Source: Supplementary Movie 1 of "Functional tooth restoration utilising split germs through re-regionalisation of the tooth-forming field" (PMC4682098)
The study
The authors dissect first molar tooth germs from the lower jaws of embryonic day 14.5 mice, tie a fine 8-0 nylon thread around the mesiodistal centre to constrict, but not fully cut, each germ, and follow what the tissue does in organ culture and after transplantation.

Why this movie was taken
It is the early of two live recordings of a ligated germ, begun immediately after ligation. The embryo comes from a cross of Fucci cell-cycle reporter mice with R26-H2B-EGFP mice. By the paper's description, green nuclei are cells in S/G2/M and red nuclei are cells in G0/G1; H2B-EGFP is also a green nuclear label. The enamel knot, an epithelial signalling centre, is known as a region of growth arrest. The germ is held in a collagen gel at 37 °C and imaged by confocal microscopy. Single view; images 35–40 min apart; no clock is printed, only a coloured bar labelled Time. Scale bar 100 µm. The thread position is not labelled.

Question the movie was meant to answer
After ligation, how do tissue shape and the distribution of the red and green signals change on either side of the constriction, if at all?

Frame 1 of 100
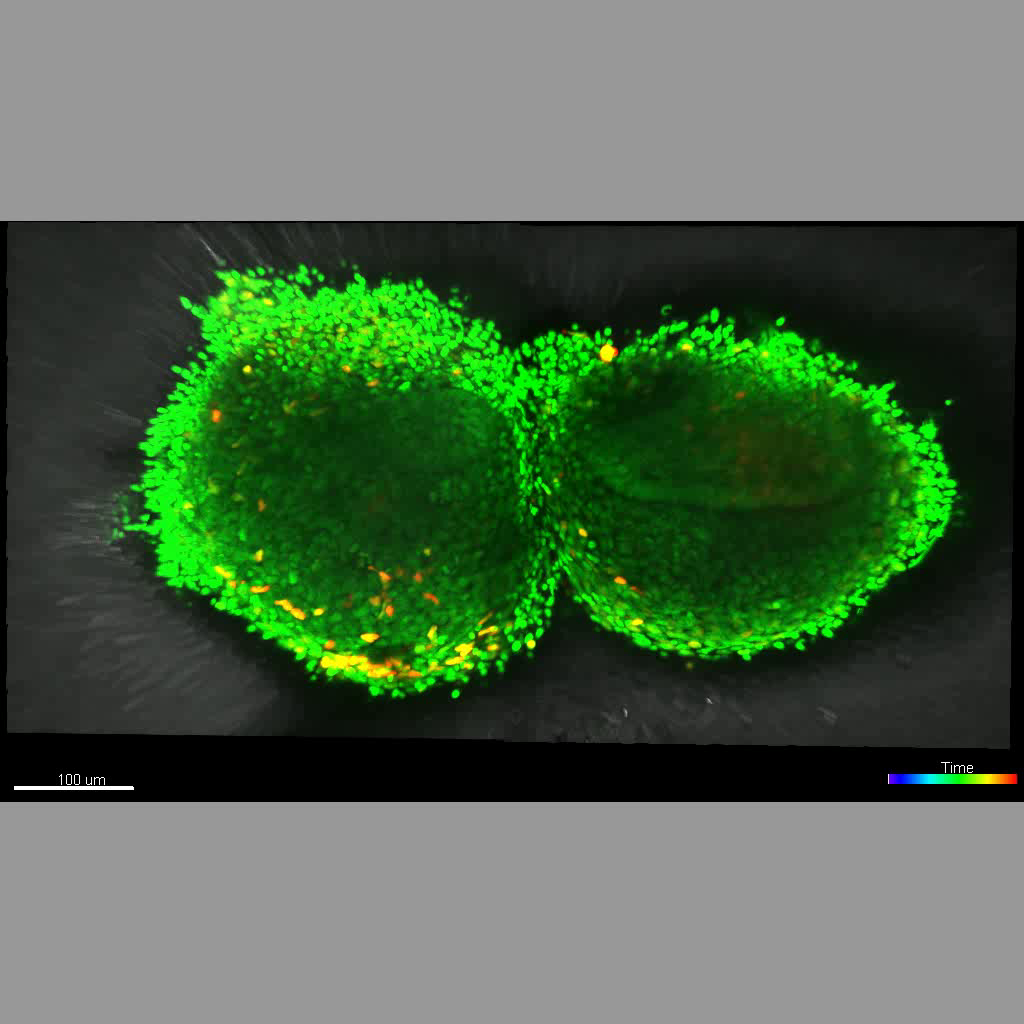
The molar germ at E14.5 is at the cap stage: an epithelial cap folds around condensed dental mesenchyme, with looser follicle cells outside. In unmanipulated germs, the primary enamel knot near the middle of the cap leaves the cell cycle and secretes signals such as Shh, FGFs and BMPs. Neighbouring epithelium and mesenchyme keep dividing, so growth around a still centre shapes the crown. Tying the germ across its middle tests whether each half can reorganise around its own signalling centre or whether the original field stays single.

Here the germ has just been squeezed into two unequal lobes, still joined by a narrow, cell-packed waist that is presumably where the thread lies. Elongated nuclei line up along this waist, consistent with compression. H2B-EGFP marks nuclei whatever their cycle phase, so its strong signal along the margins cannot be read as proliferation, and the dim interior probably reflects depth. The G0/G1 reporter is more informative: scattered cells carry it, mostly along one flank of the larger lobe, probably peripheral mesenchyme. The smaller lobe has a curved internal boundary, probably epithelial, enclosing a faint, diffuse G0/G1 patch. That could be arrested knot tissue lying deep, but blur or autofluorescence remains possible. No comparable compact patch is evident in the larger lobe.

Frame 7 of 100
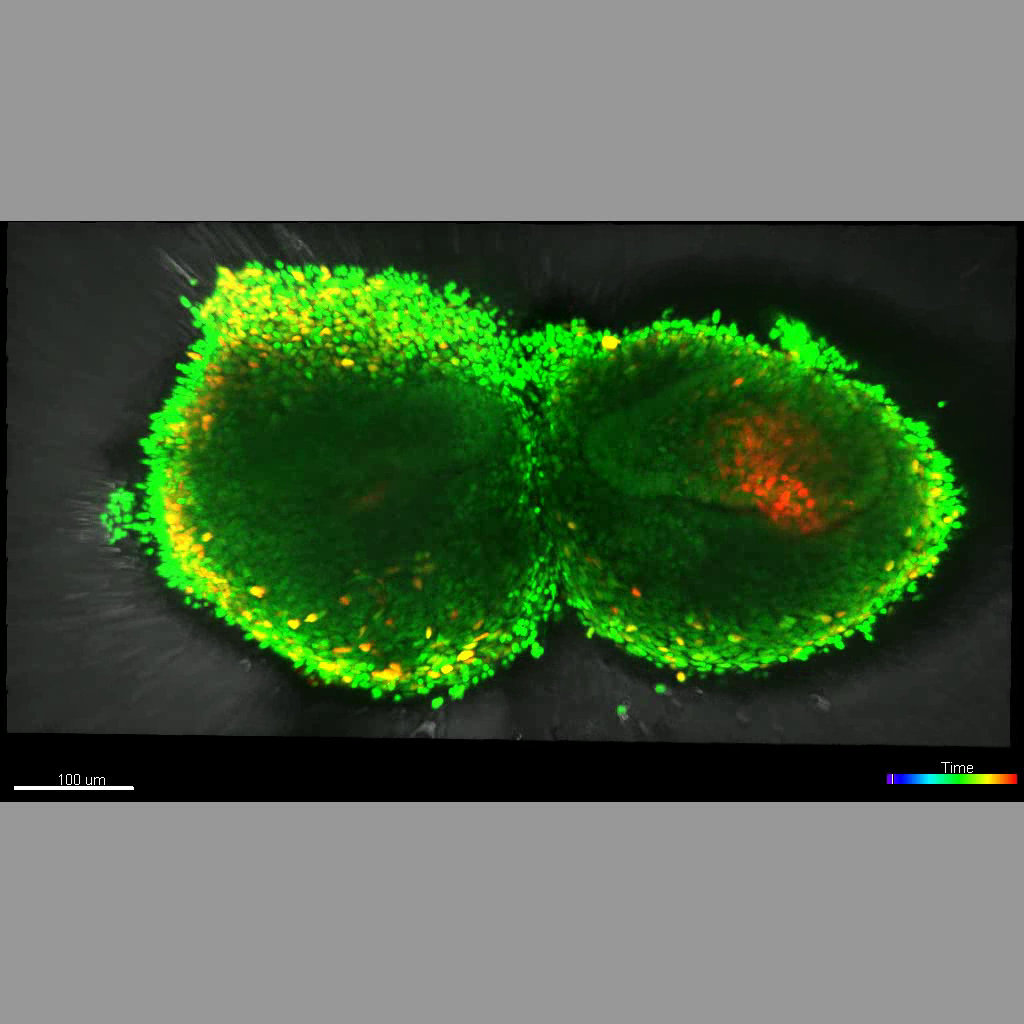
A group of epithelial cells in the smaller lobe is holding in G0/G1, as expected of an enamel knot. Over about 3.5–4 h the faint patch brightens steadily, roughly sevenfold, and resolves into individual reporter-positive nuclei, densest against the inner border of the curved epithelium. This makes the blur or autofluorescence I allowed for earlier unlikely. The Fucci G1 reporter is destroyed when cells enter S phase, so cells that stay arrested accumulate it. Because the patch was present from the start, this is probably the original primary knot caught on one side of the ligature rather than a new one. Tissue settling nearer the focal plane explains little of the rise, since H2B-EGFP at the same place increases only by about a quarter while the epithelial outline sharpens.

The larger lobe shows only a faint central smudge that does not brighten, too weak to call a second knot. Late in the interval the outer rims of both lobes gain many G0/G1 cells, most strongly along the larger lobe's flank and also at the smaller lobe's free end. Peripheral cells on both sides are probably slowing their cycle after dissection. The waist persists, and neither half has visibly reshaped much.

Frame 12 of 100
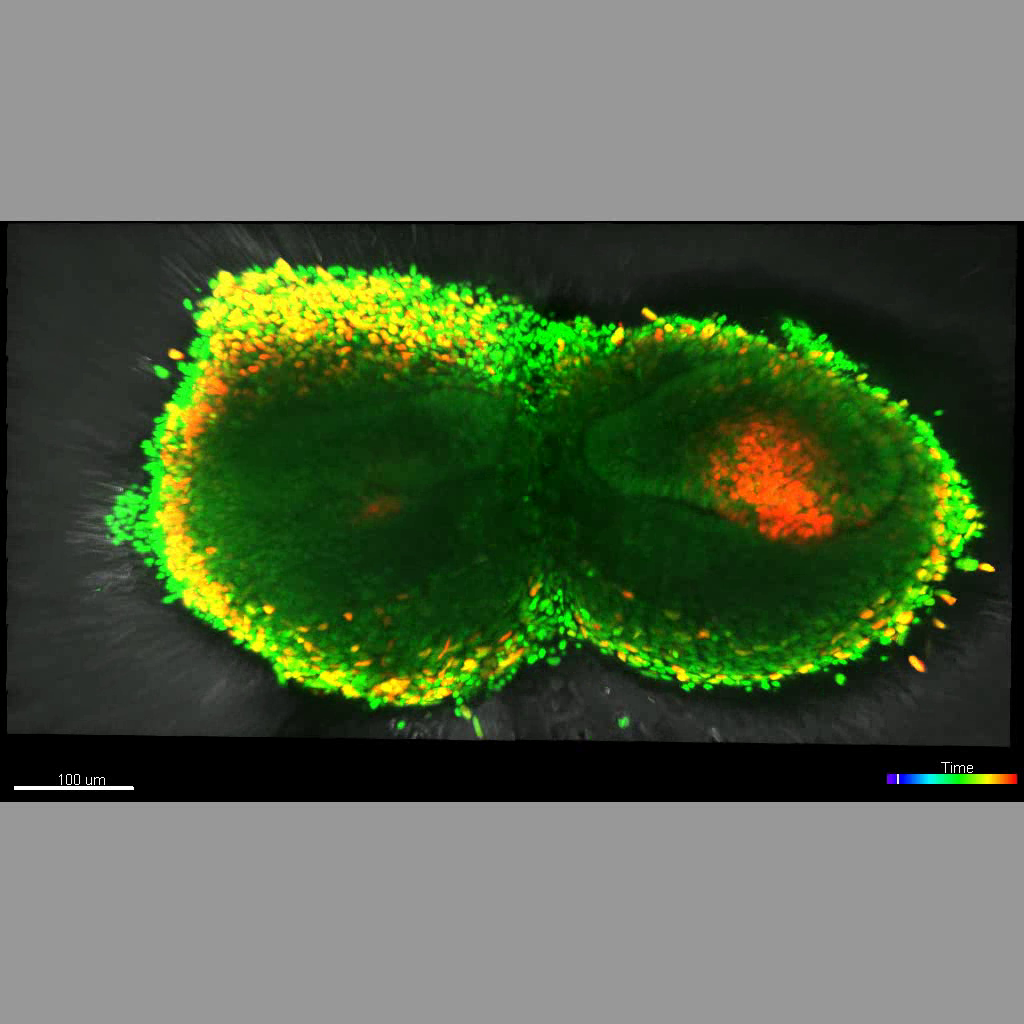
The knot-like cells in the smaller lobe are still held in G0/G1. Over roughly 3 h their reporter fills in from a speckled patch to a dense cluster, still abutting the inner epithelial border and reaching into the cap's interior, so some may be stellate reticulum rather than knot. The cluster fills in mostly in place, which favours reporter accumulating in already arrested cells over recruitment. The surrounding epithelium stays nearly free of reporter, as expected if it keeps cycling.

Peripheral cells brighten too, especially along the larger lobe's flank, so part of the rise is probably a general culture response or reporter maturation. Their overlap with H2B-EGFP does not mark G1/S transition. Elongated reporter-positive cells leave the smaller lobe's far end, probably mesenchyme migrating into the collagen.

The larger lobe's central smudge is slightly clearer but still tiny. Nuclei across mid-waist fade, leaving bright cells at its two edges; surface cells may have retracted or died under the thread, or left the focal plane.

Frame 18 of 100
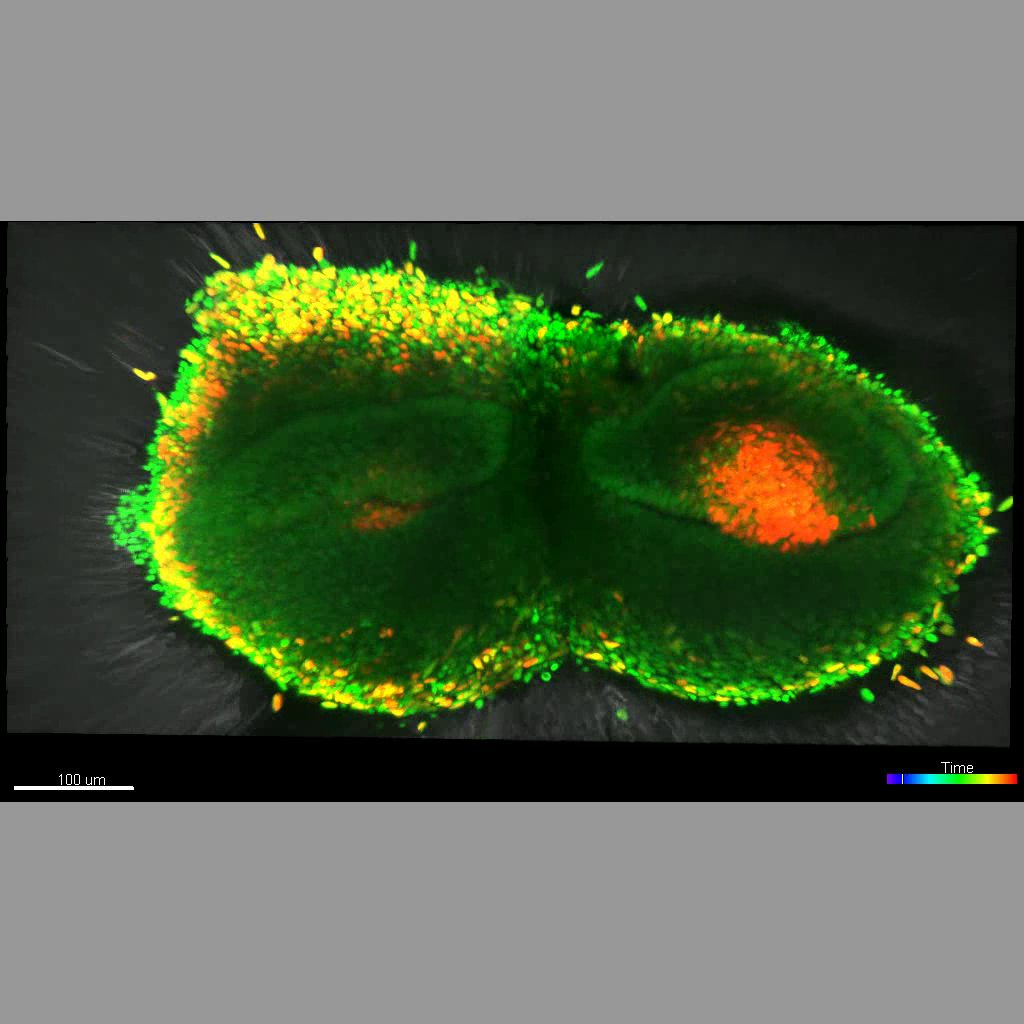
The larger lobe now seems to be building its own knot-like group of G0/G1 cells. Over about 3.5–4 h, its central smudge grows steadily into a small elongated cluster with a fainter haze beside it. The cluster lies against the epithelium's inner border, the same position the first cluster holds in the smaller lobe, so my earlier caution about a second knot looks less justified. It could be newly induced or a fragment of the original field. The larger lobe's epithelial outline sharpens too, but reporter in the group roughly doubles while H2B-EGFP there rises much less, so focus alone does not explain it; Shh or Fgf4 expression would be needed to confirm a knot.

Both epithelia now show rounded ends facing each other across a dark gap at the waist, so the cap looks split in this plane. The smaller lobe's cluster becomes denser in place, consistent with sustained arrest.

The two rims now differ. Reporter-positive cells stay abundant around the larger lobe but begin to thin out along the smaller lobe's rim, above all at its free end, perhaps as cells there resume cycling or disperse. More elongated peripheral cells enter the gel from both lobes, many carrying the G1 reporter, so leaving the tissue does not require cycling. The waist's mesenchymal notch shallows slightly.

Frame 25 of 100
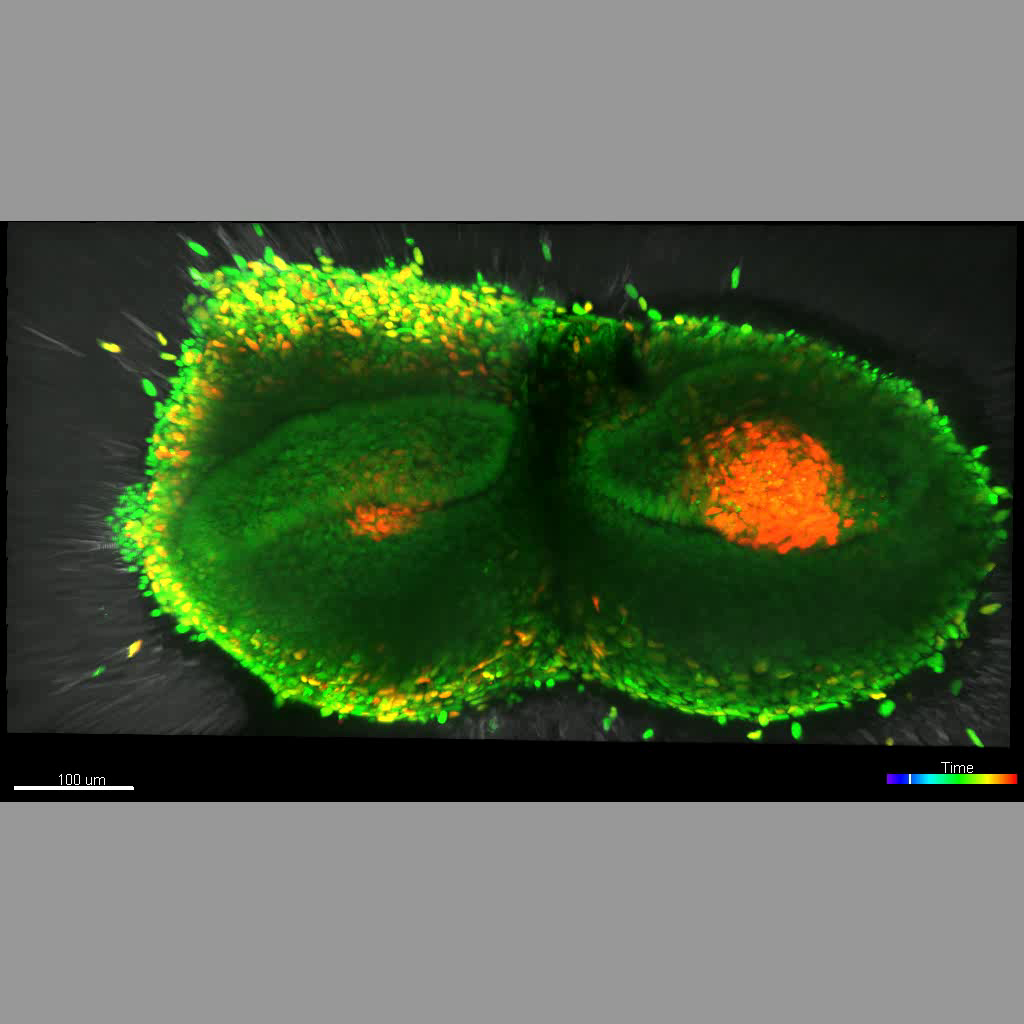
Cells at the explant's edge lose the G0/G1 reporter while the two knot-like groups stay arrested. Over about 4–4.5 h, the fraction of reporter-positive rim cells falls along the larger lobe's flank and mesenchymal margin and nearly vanishes around much of the smaller lobe. Both clusters stay bright, so bleaching is unlikely. In the larger lobe the rim keeps its H2B-EGFP, which fits cells entering S phase and destroying the reporter; in other cultured tooth germs, excess proliferation was seen at cut surfaces (PMC5010284). In the smaller lobe the rim's nuclear label dims too, so cells there may also be leaving the surface or the focal plane. The earlier peripheral rise therefore looks more like a temporary pause than steady reporter maturation.

The larger lobe's cluster brightens in place into distinct nuclei, with more scattered positive cells in the epithelium beside it. That strengthens the case for a second arrested centre, although its epithelium also brightens and sharpens.

The smaller lobe's cluster barely expands. Tiny bright specks within it might be condensed, dying nuclei, since primary knots are known to be removed by apoptosis (PMC8126415), but this is unproven. The epithelial ends remain separate across the waist, whose mesenchymal notch shallows only slightly.

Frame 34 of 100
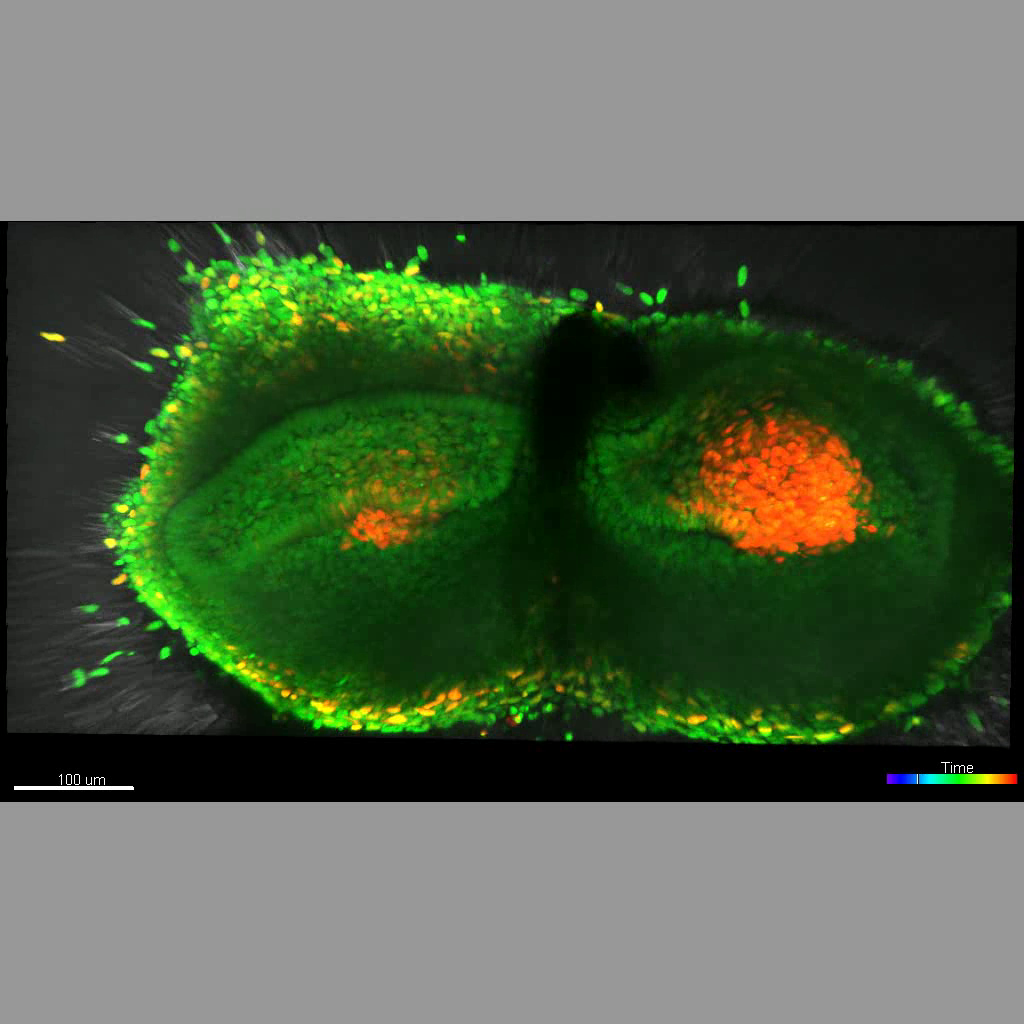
Both halves are growing around cell groups that stay in G0/G1. Over about 5–6 h, the mesenchymal side of each lobe pushes outward, the larger lobe's epithelium extends toward its free end, and the mesenchymal notch at the waist shallows further. Regrowth is probably filling it, while the epithelial ends stay apart.

The smaller lobe's arrested group broadens by about a quarter in area and its inner nuclei become more spaced, as if cells are loosening into the stellate reticulum; more positive cells also appear along the epithelium toward the waist. A few bright specks persist inside it, but the group grows rather than shrinks, so the knot is not being cleared. The larger lobe's group stays small and compact against the inner border, but more reporter-positive cells appear in the epithelium above it, suggesting wider cell-cycle exit or clearer focus.

The rim's loss of G0/G1 reporter continues along the larger lobe's flank and free end, where it roughly halves. The mesenchymal margin behaves differently: the larger lobe's holds most of its reporter, and the smaller lobe's regains some. Cells facing the papilla side therefore seem slower to re-enter the cycle than those on the flank.

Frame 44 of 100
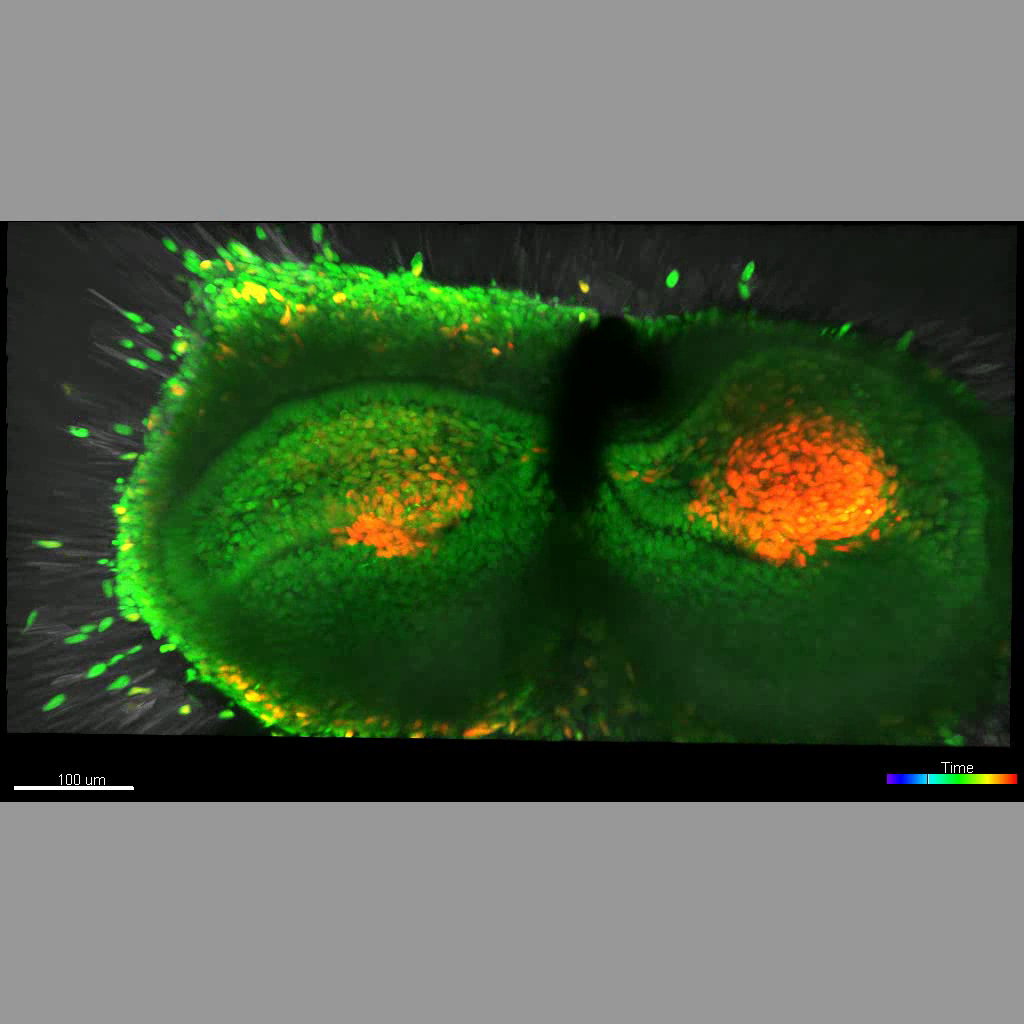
The larger lobe's arrested domain is expanding, which strengthens the case for a second centre. Over about 6 h, its dense G0/G1 group stays against the inner epithelial border while cells just inside it, toward the waist, gain reporter and merge with it into a broader patch. This gradual filling in place suggests neighbouring cells are stopping their cycle rather than migrating in. The looser inner cells may be stellate reticulum, and sharper focus may contribute.

The smaller lobe's group stays arrested and moves away from the waist with its surrounding tissue. The outer epithelium there bulges and tapers toward the ligature, probably as growth pushes against a fixed constriction.

A few G0/G1 cells appear in both epithelia beside the thread. These epithelia now reach close to the dark band, which may be the thread's shadow, so my earlier view that the cap had split is less certain. The mesenchymal margin spreads to the field's edge, and its notch is no longer distinct.

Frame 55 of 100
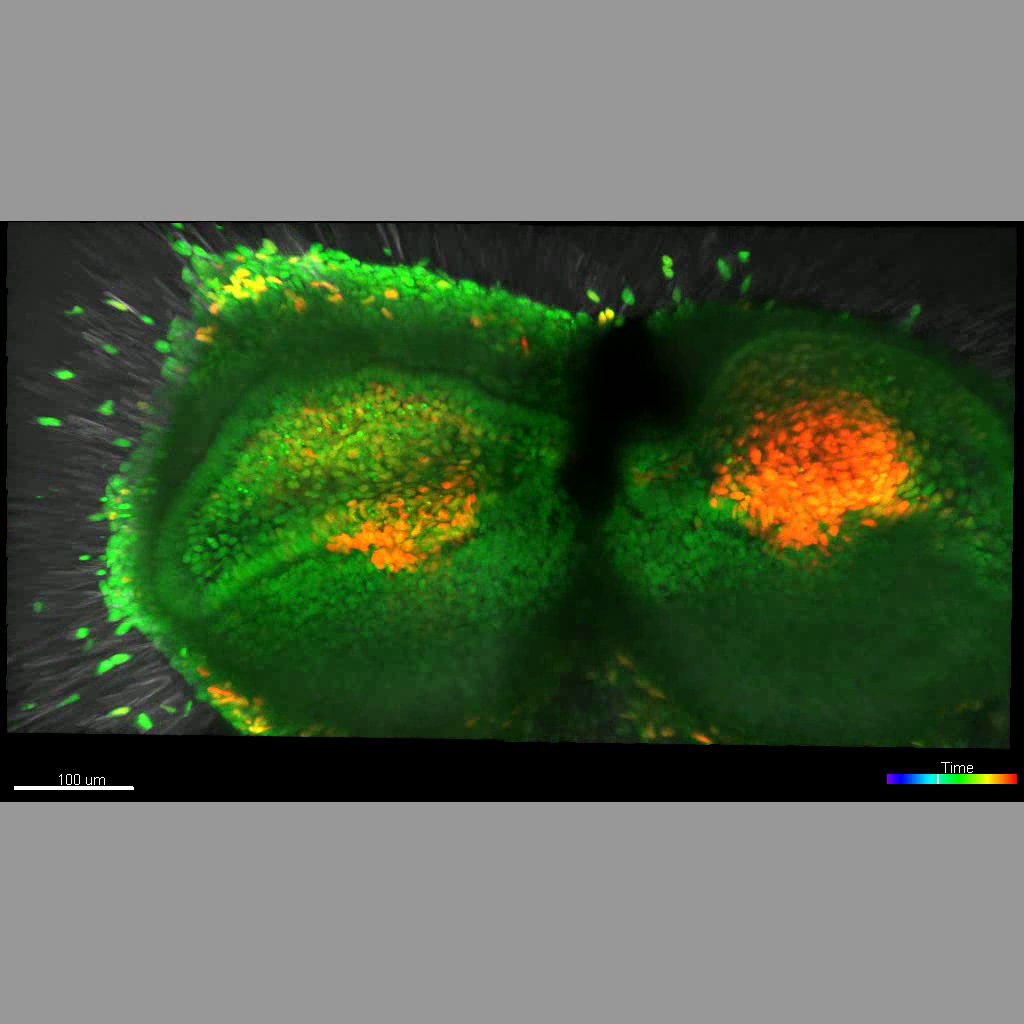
The larger lobe is behaving more like a complete small cap. Over about 6.5–7 h, its dense G0/G1 group stays at the inner epithelial border and broadens slightly, while the inner epithelium beside it becomes a clearer, nearly reporter-free layer running to the free end. The cap interior also deepens. Growth around a compact arrested group is what a working knot predicts, though clearer focus may help and signalling is not shown.

Reporter also rises diffusely through the interior above the group, probably in stellate reticulum slowing its cycle, so G0/G1 alone does not mark knot identity. Small, bright H2B-EGFP specks there could be dying or mitotic nuclei.

The smaller lobe's group stays arrested, but shifts farther from the ligature and becomes less rounded, probably carried by surrounding growth. Its few positive cells beside the thread fade, and the epithelial–mesenchymal boundary there blurs, through remodelling or movement out of plane. This leaves continuity across the waist unresolved.

